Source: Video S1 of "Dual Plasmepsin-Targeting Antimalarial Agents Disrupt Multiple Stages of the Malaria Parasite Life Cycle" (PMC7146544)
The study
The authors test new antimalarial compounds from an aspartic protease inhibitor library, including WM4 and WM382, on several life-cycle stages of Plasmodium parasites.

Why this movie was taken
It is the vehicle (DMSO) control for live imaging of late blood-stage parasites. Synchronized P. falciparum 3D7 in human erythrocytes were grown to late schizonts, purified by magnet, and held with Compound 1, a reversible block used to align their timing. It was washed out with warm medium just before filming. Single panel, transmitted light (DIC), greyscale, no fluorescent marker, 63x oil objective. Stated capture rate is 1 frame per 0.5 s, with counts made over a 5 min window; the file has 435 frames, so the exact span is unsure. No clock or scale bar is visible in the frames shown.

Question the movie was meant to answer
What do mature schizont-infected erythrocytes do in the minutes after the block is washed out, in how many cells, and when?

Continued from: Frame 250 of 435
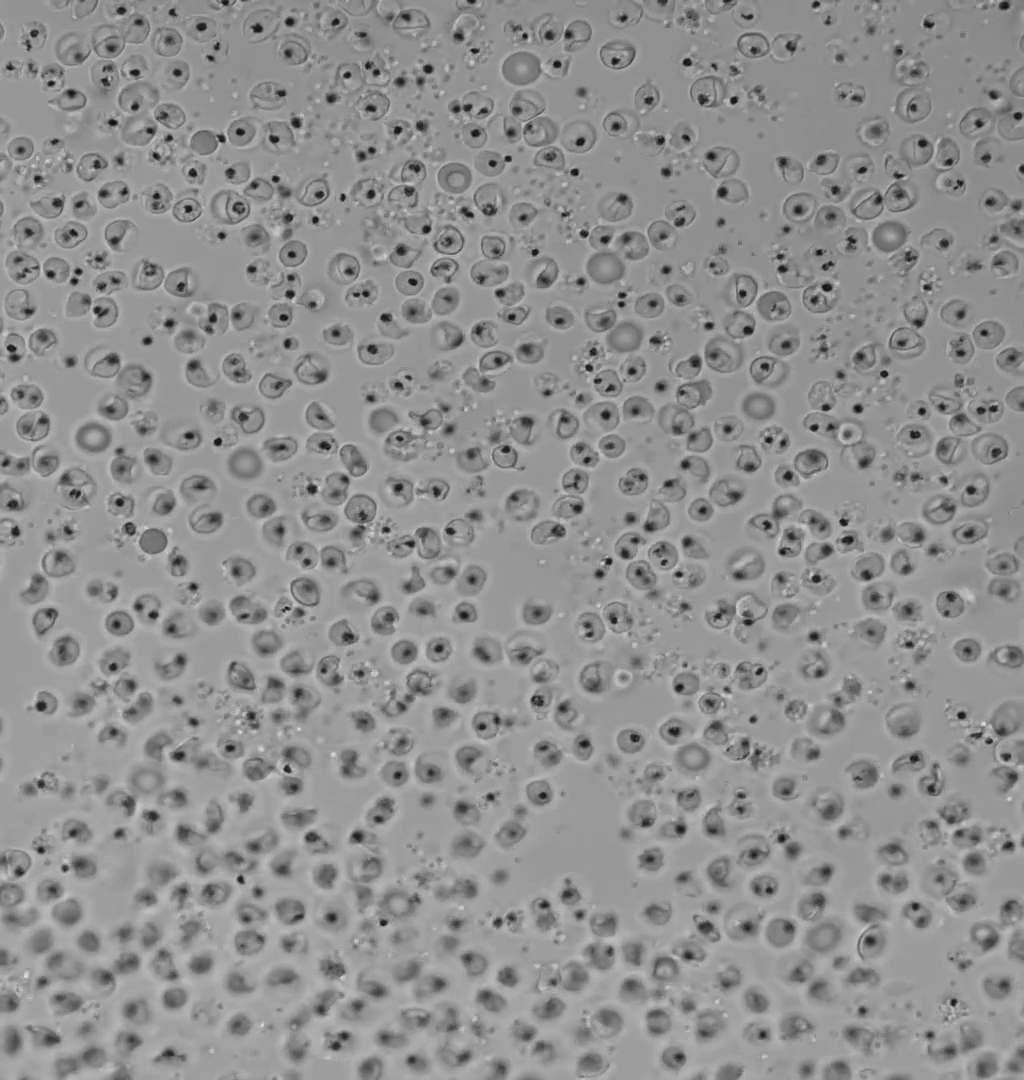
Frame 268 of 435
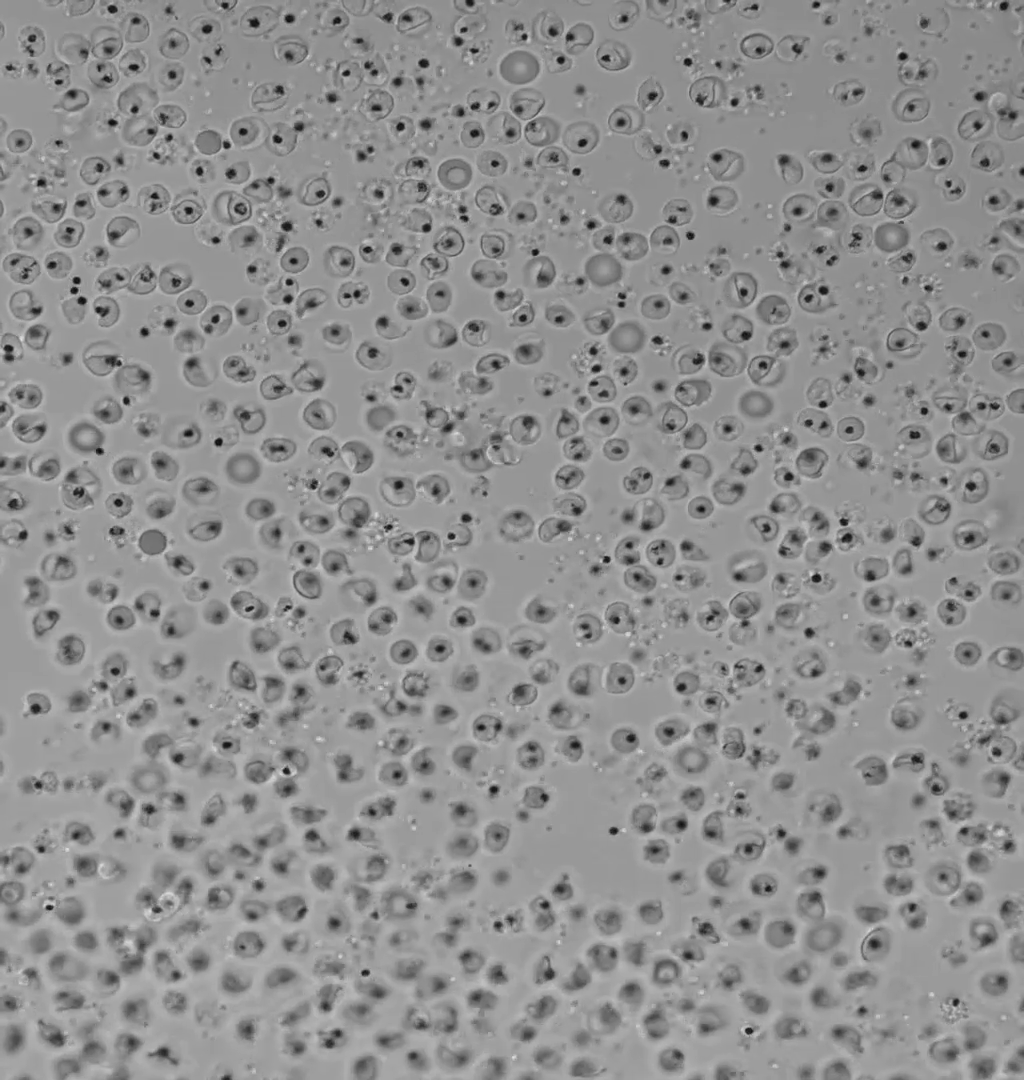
Fresh egress is hard to find over these 9 seconds or so, while infected cells keep settling out of the medium. Two bright, out-of-focus bodies present at the start, one beside an open gap near mid-field and one farther right, are replaced by closed, pigmented cells. Other bright-edged cells arrive in the lower field, some folded or angular. They add still-enclosed schizonts, so the fraction ruptured cannot be taken from the final field alone. One blurred, pigmented cell near the bottom of the field loses its body and leaves pigment with a few granules, so it is a probable rupture.

Near the right margin, a large knobbly cluster holds separated merozoites around its pigment. It is not new: it has kept its place and roughly its size since the first frame, over two minutes at the stated rate. Either its merozoites stick together after release or an enclosing membrane never failed. Established merozoite clusters mostly stay together, and several rosettes persist, consistent with uneven readiness.

A haemozoin speck now touches a smooth erythrocyte on the left, but this is not evidence of invasion: haemozoin is discarded parasite waste, and a newly entered merozoite would not yet have made any. The smooth cells remain unchanged.

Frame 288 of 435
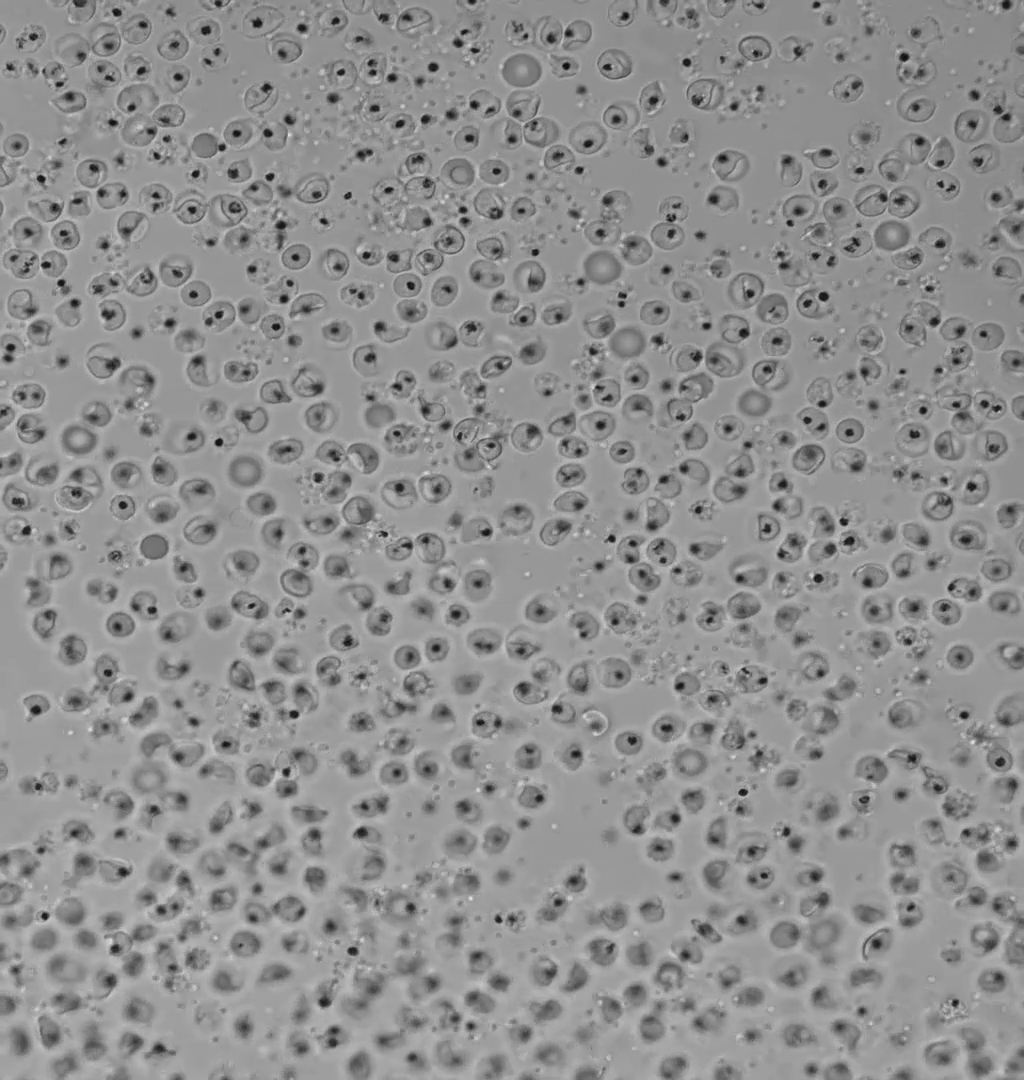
Egress continues at a modest rate, with a few schizonts opening while most stay closed. In the lower left, a round pigmented cell becomes a rosette within the interval and then scatters its merozoites between one frame and the next, after only a few seconds in that stage. In the upper left, another rosette opens into loose granules, and a dark, star-shaped cluster in the lower field spreads just as abruptly. Right of mid-field, a rounded schizont with a central haemozoin mass has been replaced by a star-shaped cluster of granules, probably its separated merozoites. This scatter in place and time is expected if each parasite completes its egress programme independently.

A new granular cluster also lies beside the smooth erythrocyte on the left, from a local rupture or carried in by drift. That erythrocyte stays round and pigment-free, with no visible merozoite entry.

Settling continues: two bright bodies in the lower left sharpen into pigmented cells, one folded, and a haemozoin core comes into focus abruptly beside an older merozoite cluster, so it is not evidence of a new rupture.

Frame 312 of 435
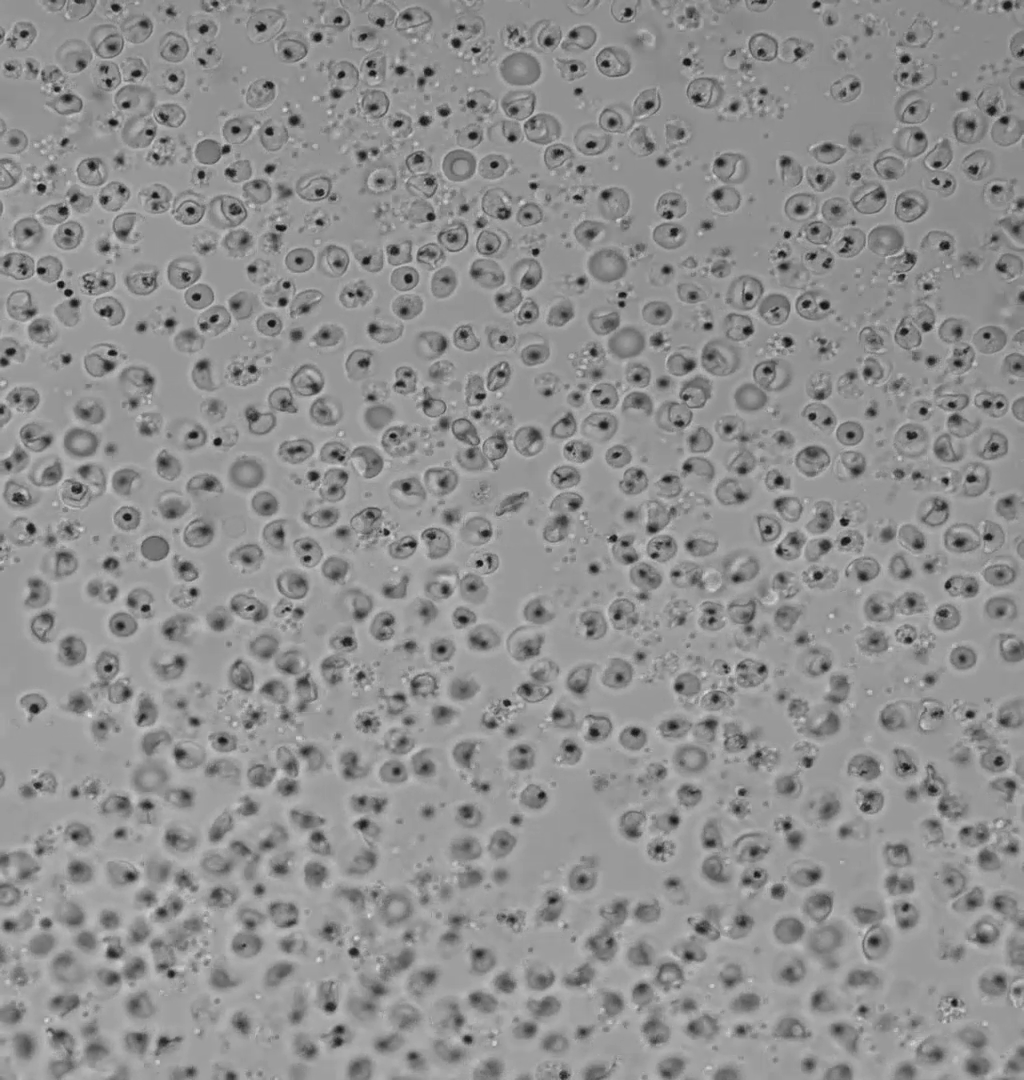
Egress has picked up again: several schizonts that were closed 12 seconds ago (at the stated rate) have released their merozoites or begun to separate them. The clearest, just below mid-field, stayed compact with its pigment for the first 2 seconds. Within about four frames its outline was gone, leaving exposed haemozoin and bright granules that then stayed clustered around it, again fast membrane failure followed by slow dispersal. A neighbour to its lower left loosened into a rosette over the same few seconds but did not scatter, so the two parasites reached different stages side by side. Farther away, a schizont in the upper left and another in the lower field are now star-shaped granular clusters.

Their wide separation fits uneven maturity, each parasite probably crossing the PKG-dependent threshold on its own.

Most of the population remains closed. Settling also continues: a bright, blurred body near mid-field resolves into a pigmented cell, and a folded cell lands nearby. Smooth erythrocytes still show no clear merozoite entry.

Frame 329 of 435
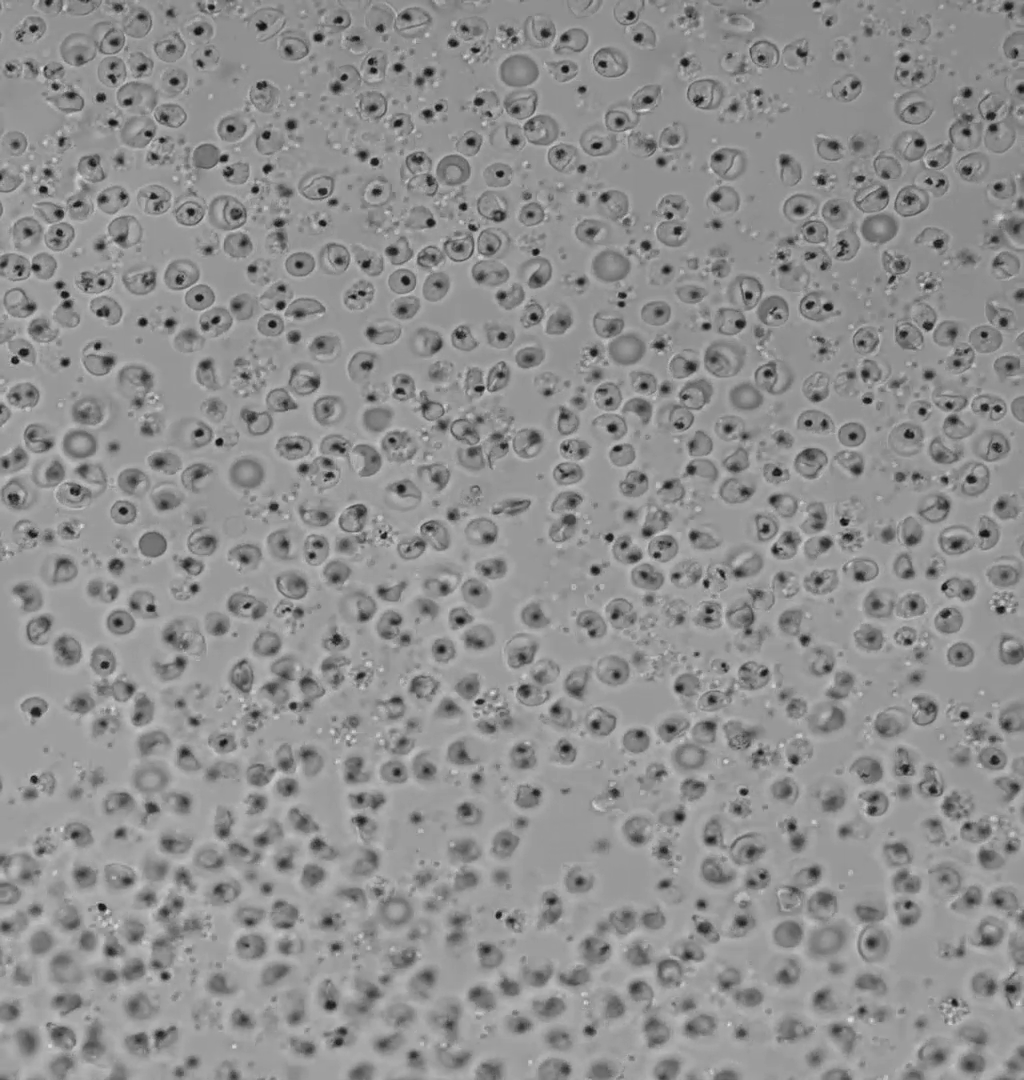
Egress continues, and one parasite now shows the two-step order that earlier notes inferred. Left of centre below mid-field, the rosette that formed in the last interval without scattering kept its merozoites around a haemozoin core for about 17 seconds in all at the stated rate. It then opened into bright, separate granules from one frame to the next. A rosette can thus lead to release, although others persist far longer, so its duration probably depends on when the remaining membrane is weakened enough to fail. The visible rosette is not obligatory: above it, near mid-field, a smooth, round schizont gave way to exposed pigment and granules in one frame, with no petals seen beforehand, although blur could hide them. Near the right margin, a blurred cell has become a star-shaped cluster, probably another rupture.

Merozoites freed earlier keep separating more slowly: clusters in the upper left and below mid-field have opened out, consistent with weakening adhesion plus drift.

In the lower left, pigment and bright granules burst from a dark, slightly star-shaped cell that had been there for several seconds, so this is a local rupture. Most schizonts remain closed, and smooth erythrocytes show no merozoite entry.

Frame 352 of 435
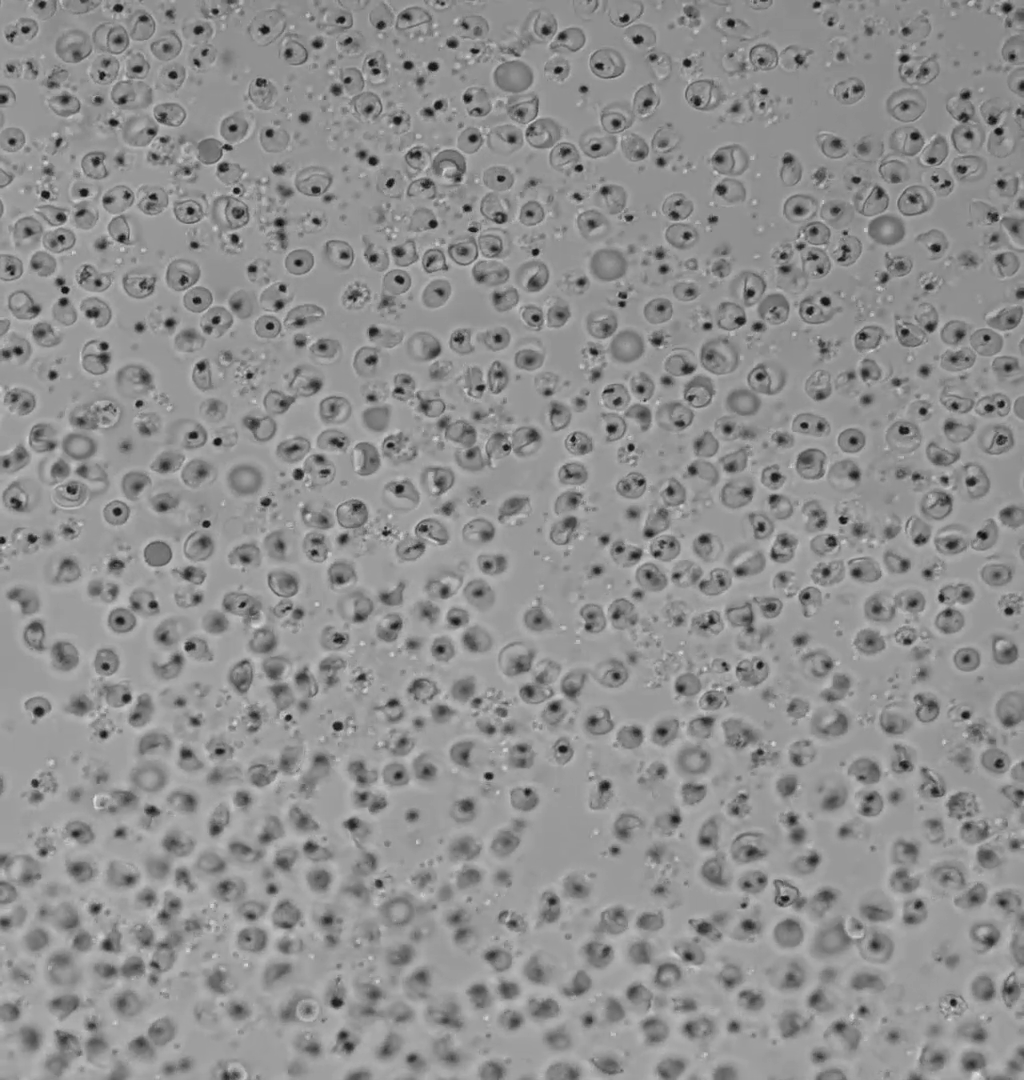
Egress goes on alongside slow dispersal over these 11 to 12 seconds at the stated rate. In the upper field, left of centre, a compact schizont with pigment stays closed for about the first 3 seconds and then opens into scattered granules within about two frames. Below mid-field, a darker cell becomes star-shaped around its haemozoin, holds that form for about 3 seconds, and scatters from one frame to the next. Its rosette stage was far shorter than the roughly 17 seconds of its neighbour, which opened in the last interval. Clusters nearby spread gradually, and the haemozoin that marked one of them is no longer distinct, having probably sunk or drifted away. A granular rosette now sits on the left where a blurred cell was, so some parasites still seem to be entering the pre-release stage. Other rosettes persist, and most schizonts stay closed.

The first possible change in a target cell appears in the upper field: a smooth, round erythrocyte now shows a dark crescent and an indented profile. Merozoite contact could deform it this way, but tilting into a cup or overlap with another cell is equally possible, and no merozoite is seen entering.

Settling continues: a bright, folded cell sharpens beside the open gap within about 2 seconds, and free haemozoin comes into focus nearby, so neither marks local rupture.

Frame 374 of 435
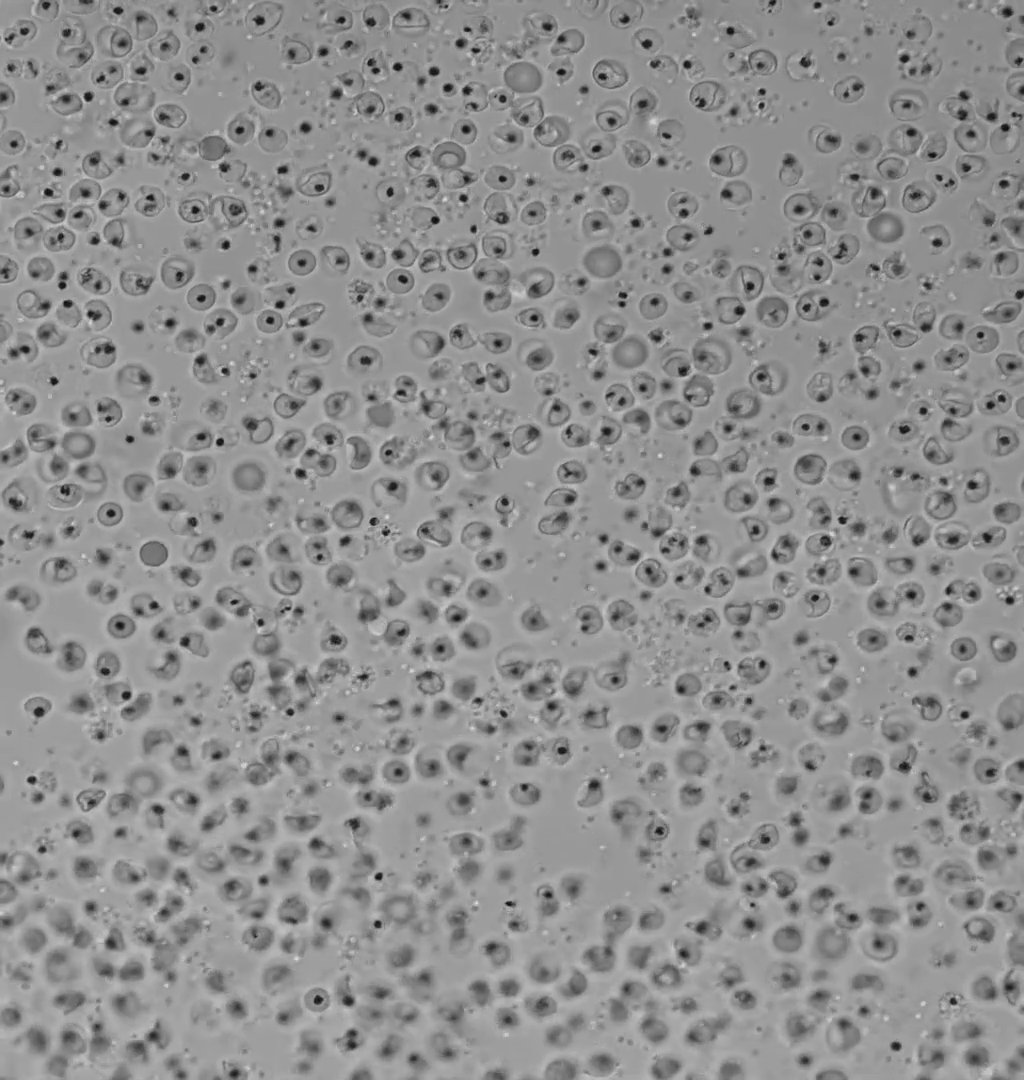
At least one schizont ruptures over these 11 seconds at the stated rate, while most of the population stays closed. Just above mid-field, right of centre, a compact granular parasite beside closed cells throws out bright merozoites and displaces its pigment within about a frame, so egress is sparse here but has not stopped. The large knobbly cluster near the right margin keeps its separated merozoites around the pigment throughout without scattering. It shows again that some parasites stall at this stage, or that adhesion holds already freed merozoites together; DIC cannot tell which. A granular cluster left of centre below mid-field is clearer than before, but I cannot follow an intact parent cell into it, so it is only a possible rupture.

The indented erythrocyte in the upper field has lost its dark crescent and now looks like a smooth cup with a pale centre. That favours tilting of a cup-shaped cell over merozoite attack, weakening the last note's possible contact. Other smooth erythrocytes show no entry.

Settling accounts for most of the change: a bright ring in the lower left becomes a closed, pigmented cell, another lands in the open gap, and free haemozoin sinks into focus.

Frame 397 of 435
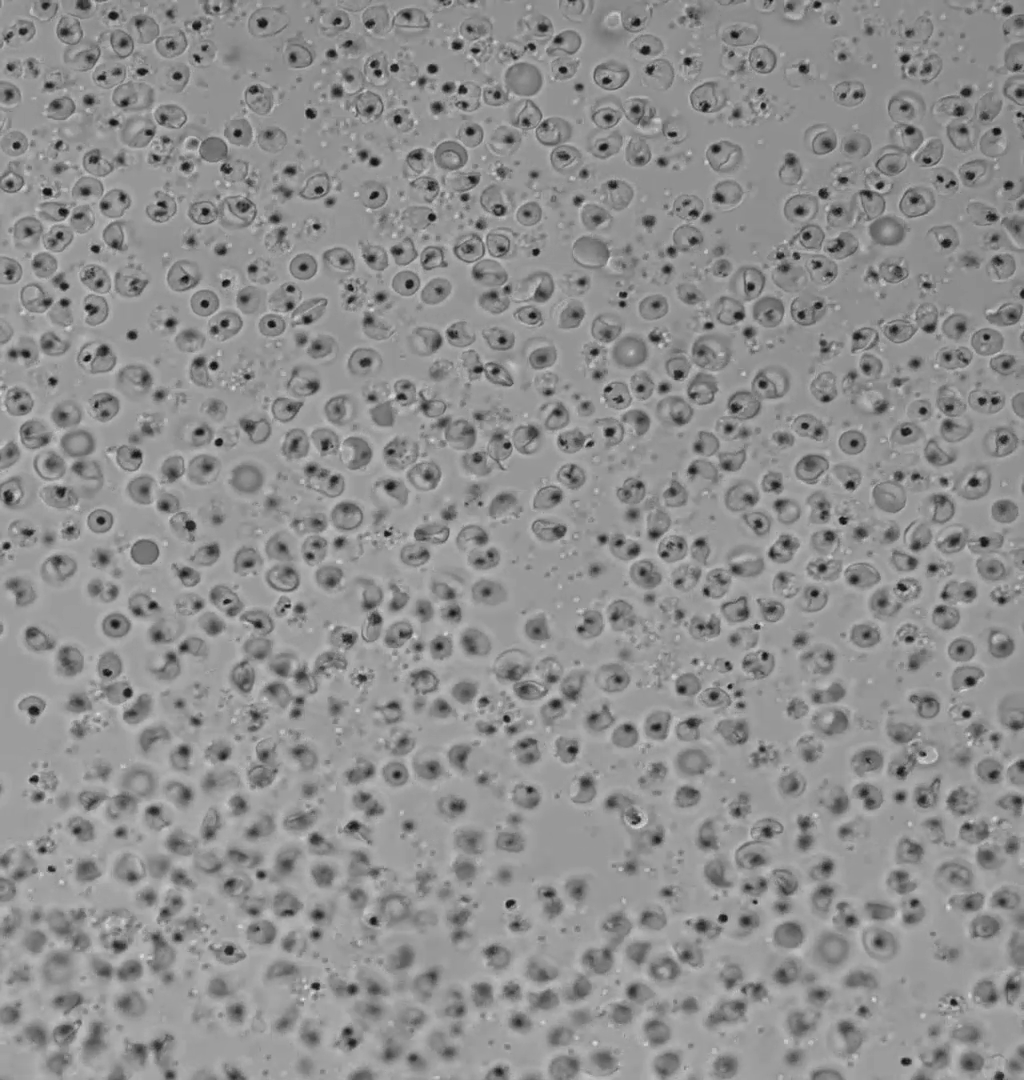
At least one schizont, and probably two, reach egress over these 11 to 12 seconds at the stated rate, while most stay closed. In the lower field, left of centre, a round schizont with central pigment keeps its outline for most of the interval, turns granular, and then sprays bright merozoites around a bare haemozoin core within about a second. In the upper field, a smooth, round cell probably ruptures too: its body disappears about midway, leaving a small pigment core with granules. An upper-left rosette has opened into looser granules, while the knobbly cluster near the right margin still holds.

The clearest movement is in a smooth erythrocyte in the upper field. It turns nearly edge-on within about 6 seconds, then lies back as an oval. That fits a disc tipped by flow or a neighbour. Attaching merozoites can also deform a target cell, but none is visibly entering.

Settling continues: a smooth, apparently uninfected erythrocyte comes into focus right of centre, adding one potential target, and several pigmented cells land below mid-field.

